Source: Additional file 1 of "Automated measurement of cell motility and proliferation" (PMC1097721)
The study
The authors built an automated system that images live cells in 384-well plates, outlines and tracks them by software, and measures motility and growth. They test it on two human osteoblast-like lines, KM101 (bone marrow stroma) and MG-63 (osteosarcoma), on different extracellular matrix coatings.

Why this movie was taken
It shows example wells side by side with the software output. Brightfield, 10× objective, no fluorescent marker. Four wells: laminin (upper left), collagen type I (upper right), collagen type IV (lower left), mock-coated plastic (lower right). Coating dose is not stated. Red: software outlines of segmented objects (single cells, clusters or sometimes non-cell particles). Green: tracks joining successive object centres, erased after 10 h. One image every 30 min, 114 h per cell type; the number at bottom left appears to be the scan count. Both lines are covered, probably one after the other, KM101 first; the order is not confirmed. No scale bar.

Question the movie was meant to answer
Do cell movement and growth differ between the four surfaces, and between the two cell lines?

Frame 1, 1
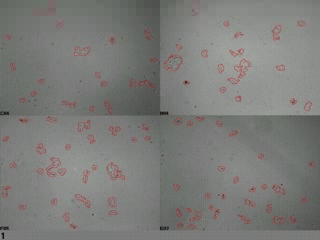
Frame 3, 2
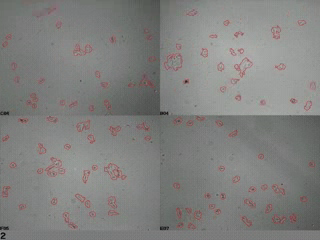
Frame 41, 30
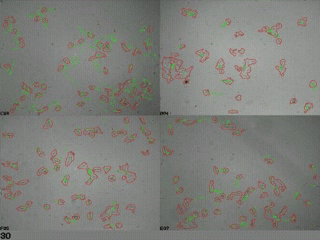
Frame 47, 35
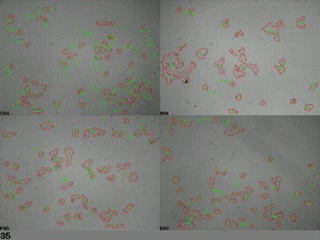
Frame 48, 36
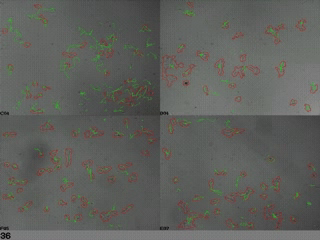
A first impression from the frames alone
Several outlined 'cells' on collagen I never move, which may bias the early motility comparison. At least five compact objects keep the same place, and mostly the same shape, while neighbouring cells crawl, stretch and merge. The pair above the central group is still recognisable at about clock 150 (about 75 h). The ring-like object lasts to at least clock 117. The compact object below the central group lasts to about clock 78. They could be dead cells, debris or plate marks, or truly arrested cells. Some join 'contact chains', including the vertical chain at clock 64. The background allows for particles, but these are counted from the first scan in a well with few objects. They could therefore lower the apparent speed on collagen I and inflate the contrast with laminin. They also show that stage drift is small, which makes real cell displacements more credible. Persistence is seen in the frames; non-cell identity and the size of the bias are inference.

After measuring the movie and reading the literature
Motionless specks counted as cells on collagen I
On the collagen I surface five outlined "cells" stay in place for many hours and are most likely debris or surface marks; counting such objects makes the cells there look slower, an effect the authors had already described, plotted and filtered out.

What cannot be tested comes first: there is no viability stain, no raw image and only one collagen I well, so that these objects are not cells is inferred, and the collagen I excess has no replicate.

What is seen is clear. In the collagen I well 5 of 5 named outlines keep their place while bone-marrow stromal cells crawl and merge around them. Pattern matching gave correlations of 0.70-0.91 at unchanged position over scans 9-36. None of 6 nearby mobile outlines did this (0.11-0.51). Continuous matches end at scans 79-153, as cells crowd in. The weakest case is the right member of the pair, often hidden by cell contact.

Figure 1B shows the same well at 36 h without red outlines. At 4 of the 5 places I see specks, granules, a faint mark and a refractile ring, and no spread cell body; the fifth could not be judged. Debris or surface marks fit best. The ring might be a dead or arrested rounded cell.

Do they bias speed? In this well, with my coarse tracker, removing 4 fixed tracks over scans 2-35 lowers the laminin to collagen I ratio from 1.91 to 1.04, or from 1.82 to 1.30 with a looser size limit. Removing 4 random tracks rarely does so. But those 4 are 3 of the named objects plus one extra dark particle; the pair gave no usable track, and the before and after intervals overlap. A near-equal ratio also disagrees with the authors' filtered data, where laminin stays clearly faster (0.453 against 0.333 um/min at start; also). Theirs is three experiments with triplicate wells and better images, so the bias is real in raw counts here but does not undo the published result.

The excess on collagen I is early: 5 fixed sites against 1-3 elsewhere in scans 2-35, two of them doubtful, and 2 against 2-4 by scans 64-90. Fixed specks are tracked on laminin and plastic in Additional File 2, and one particle in Additional File 3.

The source paper already has this. It says most fields contain such objects, plots them on collagen I, scores them by hand, measures their apparent speed, removes tracks ranging under 20 um, and names collagen I and IV where they fill the low-speed bins. The 4 long tracks I removed ranged 3.8-5.9 um, so that filter would catch them. A later paper uses the same remedy. The finding is confirmed, ordinary and already explained; only the five positions are new.

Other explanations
1. Living but arrested cells: about 7% for most of the objects. For: outlines of near single-cell size; no stain. Against: no spread body seen in 4 of 4 judged in Figure 1B, fixed outline pattern for about 40-75 h.
2. Different cells in turn at the same places: about 1%. Against: correlations 0.70-0.91 and 100% occupancy of three sites.
3. Frozen movie frames: under 1%. Some frames are repeated or blended, but 6 of 6 mobile outlines in the same frames lose their match.
4. The effect explains the published laminin over collagen I difference: about 3%. Against: after the 20 um filter the paper still has KM101 at 0.453 against 0.333 um/min at start (10 ug/ml; Figure 4), the same order in Figures 5 and 6, and in 27 hand-tracked cells per treatment (Figure 13A). My near-equal filtered ratio in one well disagrees with this and is the less reliable result.

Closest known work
Nearest: PMC1097721 (opened, source). Same kind of object, same collagen I emphasis, same remedy. Left over as new: only the positions and lifetimes of these five objects.
PMC3962212 (opened at matching passages): brightfield tracking that discards non-moving objects, about 30% of tracked objects, called immobilised, attached, dead or lysed. Same problem and remedy, other surfaces, later.
PMC2858025 (opened by keyword only): no match for debris, immobile or dead cells.

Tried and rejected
Early speed tables used 5.6 um per movie pixel; Methods give about 8.2 (658 pixels x 2 um over 160), so checks replace them. Centroid following failed for the pair, whose outlines fused. Green-spot counts were rejected: some spots were cells, and in Additional File 3 tracks persist anyway. The reader's refuter "equal fixed fraction in every well" fails for scans 2-35 but holds by scans 64-90. The refuter "unchanged speed difference after removal" was not met. Three literature searches.
Correction to my first version: it said the removal test covered the named objects; it covered 3 of the 5 plus the dark particle.

